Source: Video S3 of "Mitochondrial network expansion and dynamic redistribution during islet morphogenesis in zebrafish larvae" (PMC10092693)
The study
The authors label mitochondria in pancreatic islet cells of living, anaesthetised zebrafish larvae, image them in 3D by spinning-disc confocal microscopy, and measure mitochondrial shape and network structure while islet cells differentiate and gather into clusters.

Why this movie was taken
It is part of the time-lapse description of mitochondria in untreated cells, here a small endocrine cell cluster rather than an isolated cell. Larvae carry neurod:mitoGFP (green, GFP targeted to mitochondria) and neurod:memKate (magenta, cell membranes). Left: both channels as a 3D view with a reference grid; right: the GFP channel alone. The time-lapse series are described at 7-8 days post-fertilisation; the exact age here is not given. Z-stacks were generally taken every 1-3 min, sometimes at longer or irregular intervals. The printed clock runs from 00:00 to 00:09; its unit is not stated but is probably h:min. No scale bar; grid spacing is not given.

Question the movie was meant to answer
What do mitochondria do over time in cells that are part of a cluster, and does this differ between parts of the cell?

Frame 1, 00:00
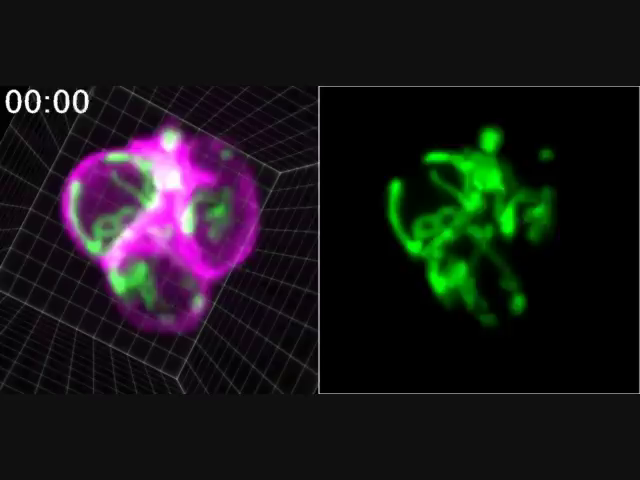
A few pancreatic endocrine cells, at least three, have gathered into a small cluster in the larva. neurod drives both reporters in cells committed to, or already in, the endocrine lineage; memKate outlines their membranes, and mitoGFP shows where mitochondria lie and how they are shaped, but not how active they are. In other cells, motors carry mitochondria along microtubules, while fusion (mitofusins, Opa1) and fission (Drp1) join and divide them. In mature beta cells their ATP couples glucose to insulin release, though hormone identity is unknown here. The movie asks whether this remodelling differs between regions of clustered cells.

At the start, the cells press together, and memKate is strongest where their membranes meet, probably because apposed membranes add up. The mitochondria are mostly tubular rather than fragmented. One cell has long tubules curving beneath its free surface and a looped network nearer its neighbours; its large mitoGFP-poor interior is probably mainly nucleus. Mitochondria are dense toward the cluster's centre, and a thick mass in another cell lies near a contact, with smaller pieces on its far side. This suggests polarised distribution, although overlap in the 3D view could exaggerate the central density. A small membrane-bounded bulge also contains mitochondria, perhaps a protrusion. One frame cannot show which parts move.

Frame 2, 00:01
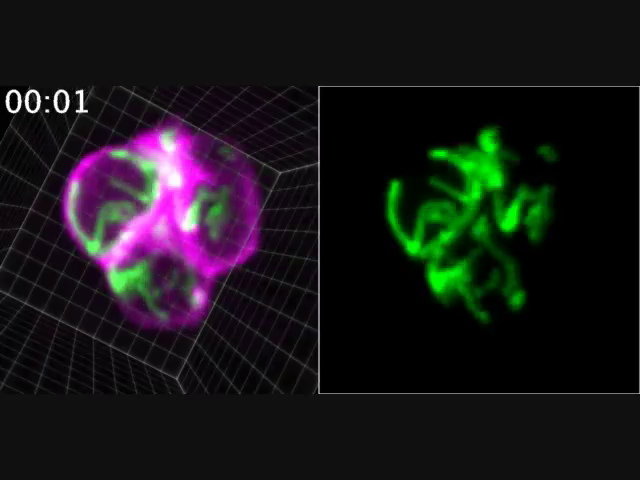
The mitochondrial network is remodelling inside cells whose outlines and contacts barely change, so organelle movement, not cell rearrangement, probably accounts for most of the difference. In the cell with the looped network, the rings near its neighbours have partly opened into a broad arch that rises from a bright spot where the free surface meets the lower contact; one small loop remains at the arch's inner end. The long tubule beneath the free surface keeps its course. That tubule may be held by cortical or microtubule attachments, whereas the looser inner tubules can bend and slide.

In the lower cell, the thick mass stays near the contact, but a thin tubule now runs from it to where a separate-looking piece lay on the far side. Motor-driven extension followed by fusion could explain this, but the GFP view already hinted at a link, so a shift in depth is also possible. The third cell's network keeps its general layout. One interval shows uneven mobility, not yet a consistent regional difference.

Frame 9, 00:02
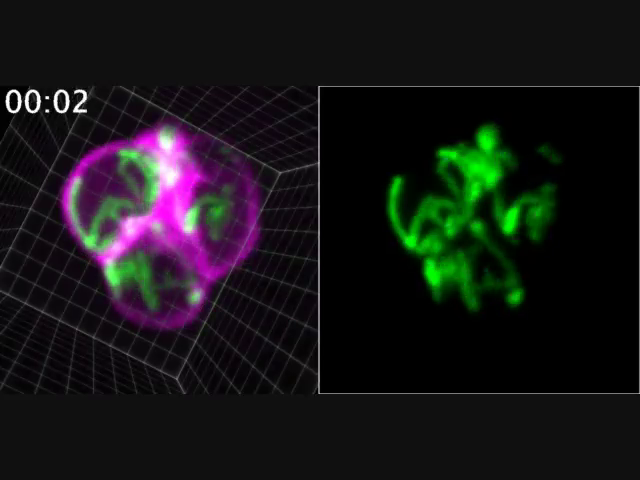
The mitochondria keep rearranging while the cells hold their outlines and contacts, and the interior tubules again move most. In the cell with the peripheral tubule, a straight inner tubule that ended freely has swung toward the curved tubule lining the contact, and the two now appear to close a loop. Tethering and mitofusin/Opa1-mediated fusion could join them, but overlap in depth would look the same. The lower arch has also changed shape, while the tubule beneath the free surface again keeps its course. The upper stretch of the contact-lining tubule also stays largely in place, so the contrast so far may be cortex versus interior rather than free side versus contact side. Against that, the mitochondrial line along the lower contact, continuous until now, has thinned and broken into beads, so not every cortical mitochondrion is stable.

In the lower cell, the thick mass has opened into a compact part at the membrane and a broad tubule beside it, while the thin extension toward the far side is no longer distinct. Retraction, bundling or tilting could explain this. The third cell changes little: the tubule arching from its bright contact segment to its inner network is only smoother, and the segment persists.

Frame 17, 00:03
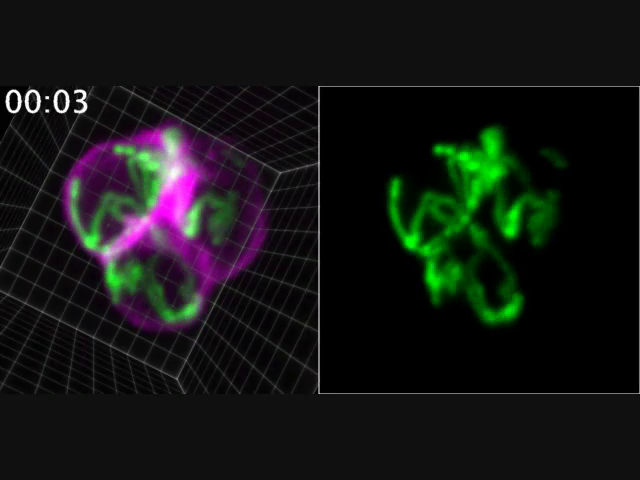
The lower cell has reorganised its mitochondria most, building a continuous-looking curved tubule beneath its free surface. The broad tubule that ended near that surface has bent toward the far side and now meets the bright piece there. With the thin strand already running from that piece toward the cluster's centre, it nearly encircles a mitoGFP-poor space, perhaps the nucleus. Motor-driven extension and end-to-end fusion would explain this, though the pieces may only touch or overlap in depth. The compact mass near the upper cell's contact persists.

In the upper cell, the free-surface tubule again holds its course, but the contact-lining tubule has changed: it looks like several strands fanning from the contact, with a beaded tip reaching away from it. Beading can precede fission, but no break is visible. These changes weaken the earlier cortex-versus-interior contrast, since peripheral mitochondria can also rearrange. The third cell keeps its arch and bright contact segment, so remodelling differs between neighbours as well as within cells.

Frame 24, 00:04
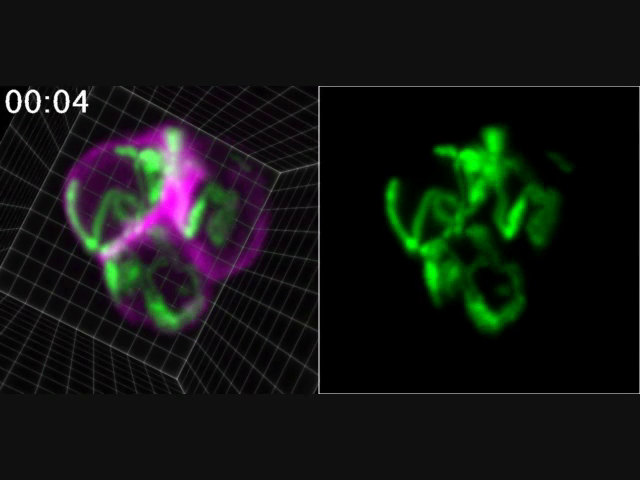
The lower cell remodels most again, and its mitochondria now form a rounder, more nearly closed ring around the mitoGFP-poor space. The long strand that ran fairly straight from the far side toward the cluster's centre has kinked: its outer part now bows around as the ring's inner side, and only a dim link seems to join it to a brighter piece near the junction of the three cells. Bending of one flexible tubule would explain this most simply; fission and rejoining, or a tilt in depth, could look similar. A faint mitochondrion inside the ring may lie above or below a nucleus, so the nuclear reading remains tentative.

In the upper cell, the strands fanning from the contact have gathered at their upper end into a compact, rounded mass, probably by bundling or retraction, with thinner strands still below it. The beaded tip persists without a clear break. The free-surface tubule keeps its course yet again, so it is this cell's most stable mitochondrion, while mitochondria near contacts rearrange. The third cell's contact segment has lengthened into a straighter rod.

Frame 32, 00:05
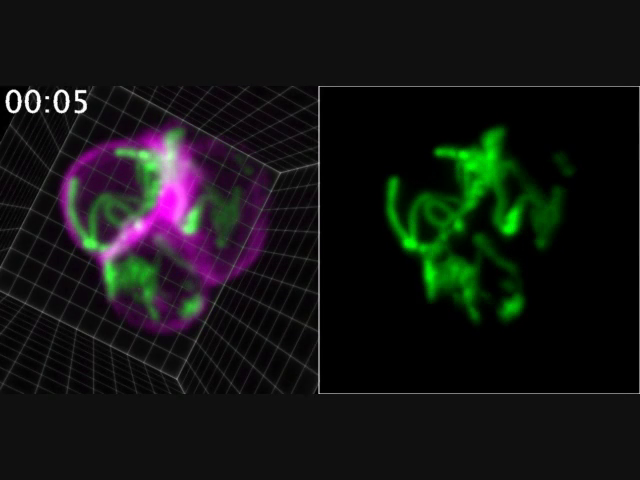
The lower cell opens the ring it had just closed, so its mitochondrial connections look transient. The arc beneath its free surface is gone, leaving a tubule that ends freely below the contact-side mass and a separate bright piece on the far side. Drp1-driven fission and retraction could do this, but so could a tubule swinging out of its earlier path. The long strand from the three-cell junction toward the far piece has straightened again, as expected if its kink at 00:04 was a reversible bend rather than fission.

In the upper cell, the rounded mass has spread back into a strand along the contact, while the mitochondria along the lower contact remain a weak, beaded line. The beaded tip is a smoother rod, still attached, so beading did not lead to visible division; in other cells mitochondria can bead and then smooth again without dividing [PMC13627768]. The inner loop is clearer, while the free-surface tubule barely moves. In the third cell, the contact rod has shortened and the outer network has narrowed, perhaps by turning in depth.

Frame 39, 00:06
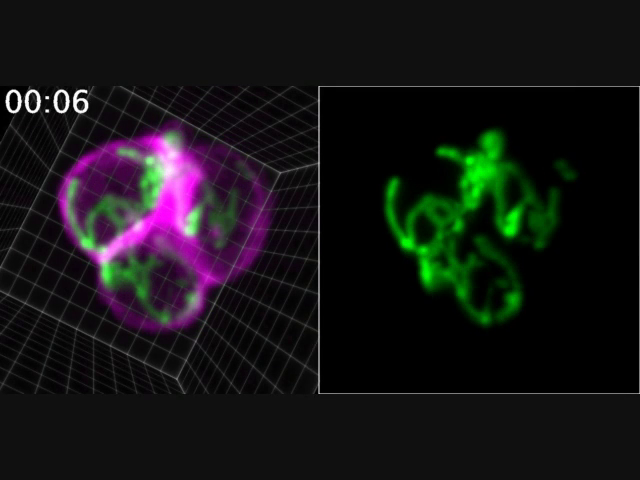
The lower cell rebuilds the mitochondrial ring that had opened at 00:05. The tubule that ended freely has lengthened beneath the free surface, and the bright far-side piece has drawn out into an arc that almost meets it and joins the strand from the three-cell junction. The ring's return along much the same path suggests a lasting track, probably microtubules curving around a nucleus, on which tubules extend, retract and perhaps refuse; a slight dip in mitoGFP where the ends meet leaves fusion unproven. The contact-side mass has resolved into branching tubules plus a compact piece at the membrane, so part of it was probably a folded network rather than one swollen mitochondrion.

In the upper cell, the contact strand has gathered again into a knobbly clump, as its upper end did at 00:04. This fits repeated bundling and spreading, while the weak, beaded line along the lower contact stays much as before. The free-surface tubule again holds its course, and the third cell's contact segment persists.

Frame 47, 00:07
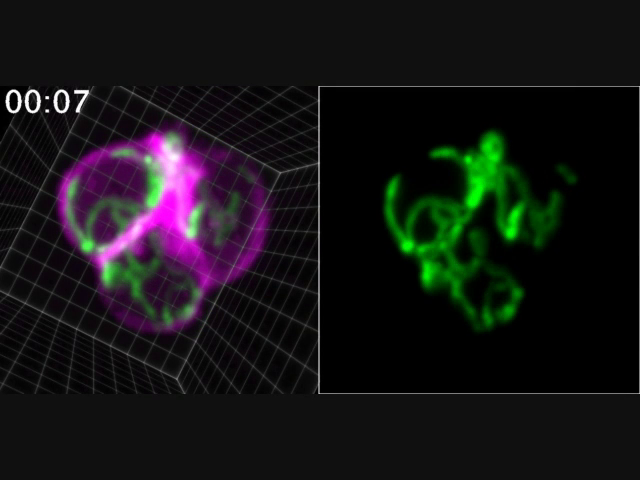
The lower cell keeps its mitochondrial ring but rebuilds it from differently arranged pieces. The smooth strand that ran from the three-cell junction to the far side has become a blunt piece near the junction and a thinner, angular segment closing the ring's inner side, much as at 00:04. This return to an earlier layout favours reversible bending or sliding along a lasting scaffold, although fission and refusion remain possible. Beneath the free surface, the tubule now ends in a point beside a strand that turns inward, so the ring is again incomplete there.

In the upper cell, the knobbly clump has smoothed into a thick, elongated mass along the contact, and a rounded bead on the lower contact has drawn out into a short strand reaching toward it. The inner arch is broader, while the rod reaching from the contact now curves along the free surface, with only a thin link to its base. The long free-surface tubule and the third cell's contact segment persist, so stability depends on the particular mitochondrion as well as its region.

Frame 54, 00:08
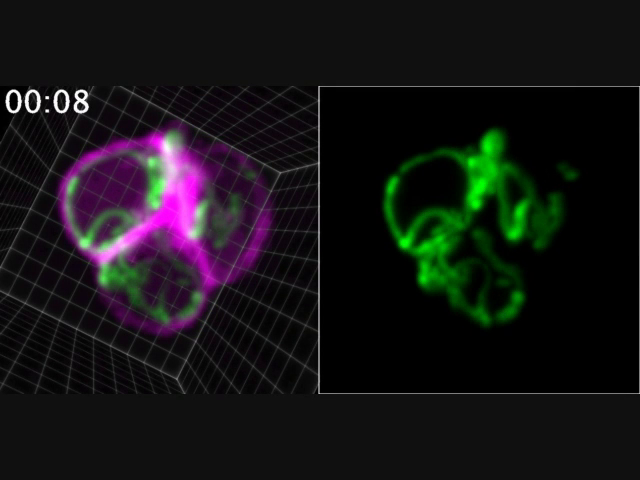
The upper cell now has mitochondria along nearly its whole free surface. The rod that reached from the contact has drawn out into a long, thin arc beneath the membrane, meeting or almost meeting the tip of the stable peripheral tubule. It thinned and dimmed as it lengthened while its total mitoGFP stayed roughly constant, as expected if motors stretched one mitochondrion along a cortical microtubule track rather than adding new mitochondrial material. The peripheral tubule's tip stays more than twice as bright as the arc, with a narrow dim junction between them. In other cells matrix GFP spreads through a connected mitochondrion within seconds [PMC3981180], so complete fusion is unlikely, but docked ends and a gap too narrow to resolve would look the same here, and depth could also affect brightness. The free surface is therefore not a fixed zone: one tubule holds its place while another extends.

The same cell's inner arch has flattened toward the lower contact. In the lower cell, the smooth strand from the three-cell junction has returned, again favouring reversible bending, and the inward-turning strand now arches across the ring's interior. The third cell's contact segment persists.

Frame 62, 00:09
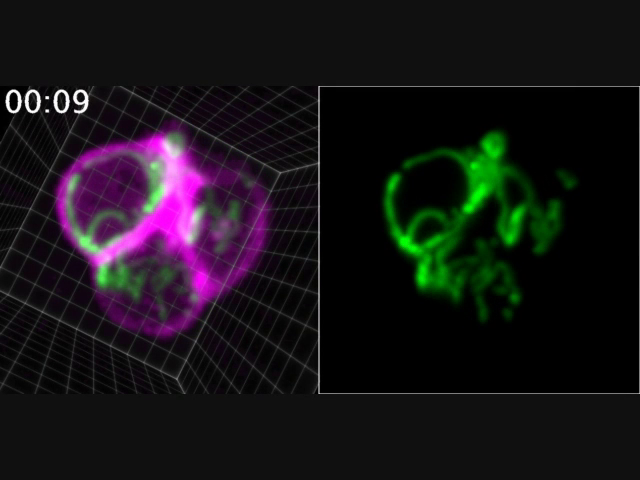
The lower cell's mitochondrial ring has come apart. The tubules beneath its free surface are gone except for a short stub, short branched ones now cross the formerly mitoGFP-poor interior, and small separate pieces remain on the far side. Fission with inward transport could do this, or the lower cell's contents may have shifted in depth. The cluster as a whole has not turned, because its neighbours keep their outlines and mitochondrial layout. The border with the third cell looks thicker, but memKate is also brighter in the other cells, so this is weak evidence for tilting. Either way, my earlier reading of a lasting track around a nucleus is weakened, unless these tubules lie above or below it.

In the upper cell, the free-surface arc has drawn back slightly, while the peripheral tubule's tip holds its place, leaving a clearer gap between them. Any contact at 00:08 did not become a lasting fusion; whether the two ever touched, or fused briefly and divided, is unresolved. The inner arch is rounded again, and the contact mass has stretched toward the three-cell junction. The peripheral tubule and the third cell's contact segment persist to the end, so stable and mobile mitochondria coexist within clustered cells, without a simple division between contact and free sides.

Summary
In this cluster of at least three endocrine cells, neighbours keep broadly the same contacts while their mitochondria continually bend, extend and apparently join and part. Motors, microtubule tracks, fusion and fission are known from other cells to drive such changes; here they are inferred. The movie covers 00:00 to 00:09, probably nine minutes, as ten time points.

The upper cell keeps one tubule beneath its free surface throughout, while its inner loops partly open into an arch (00:01-00:02), with a small loop kept beside it until 00:07. The line along its lower contact thins and breaks into beads at 00:02. Its contact-side mitochondria bundle and spread (00:03-00:07), and a rod there lengthens into a thin arc that approaches the stable tubule (00:08), then draws back slightly (00:09). The lower cell builds a mitochondrial ring (00:03-00:04), opens it (00:05) and rebuilds it (00:06-00:07); by 00:09 short branched tubules cross its interior, although a local shift in depth may contribute. The third cell keeps a bright contact segment while its other tubules change. The mitochondria stay largely tubular, without lasting wholesale fragmentation. mitoGFP reports their shape and position, not ATP production, and its overall dimming by about 30% is probably bleaching rather than loss of mitochondria.

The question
The movie answers partly. Clustered cells remodel their mitochondria between successive time points, and the extent differs within and between cells. Mitochondria stay concentrated near contacts from 00:00 to 00:09, but those masses change shape, so lasting position does not mean immobility. The third cell's contact segment and the upper cell's free-surface tubule both persist, whereas the lower cell's ring (00:04-00:07) and the upper cell's extending arc (00:08) are mobile on free sides. There is therefore a regional difference in density, but no simple contact-versus-free rule for mobility. An isolated cell filmed on the same clock (Video S1) also keeps a bright mass and peripheral strands while its smaller pieces move, so the mixture of stable and mobile mitochondria is not special to clusters. Three cells, overlap in depth, possible tilting and different views of the isolated cell prevent a general conclusion.

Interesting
1. The upper cell's stable tubule and inner arch share a bright spot where its free surface meets the lower contact, from 00:01 to 00:09. It could be an anchor or a microtubule-organising site. The persistence is clear; its identity is a guess. Label centrosomes and microtubules, then cut or depolymerise the microtubules locally.

2. The upper cell's thin arc meets or nearly meets the stable tubule at 00:08, yet a clearer gap separates them at 00:09. This could be docking without fusion, brief fusion, or an approach that stopped short. I am sure of the approach, but unsure that they touched. Photoactivate a matrix marker in one tubule and see whether it spreads into the other.

3. The small bulge at the cluster's edge keeps mitochondria throughout; its mitoGFP is rounded at 00:00, elongated at 00:05 and almost ring-like at 00:09. It could be a mitochondria-supplied protrusion, like the mitochondria-containing processes of the isolated cells in Videos S1 and S2, or part of another cell. Confidence is high for persistence, low for function. Sparse membrane labelling would identify its owner, and labelled vessels or nerves would show any target.

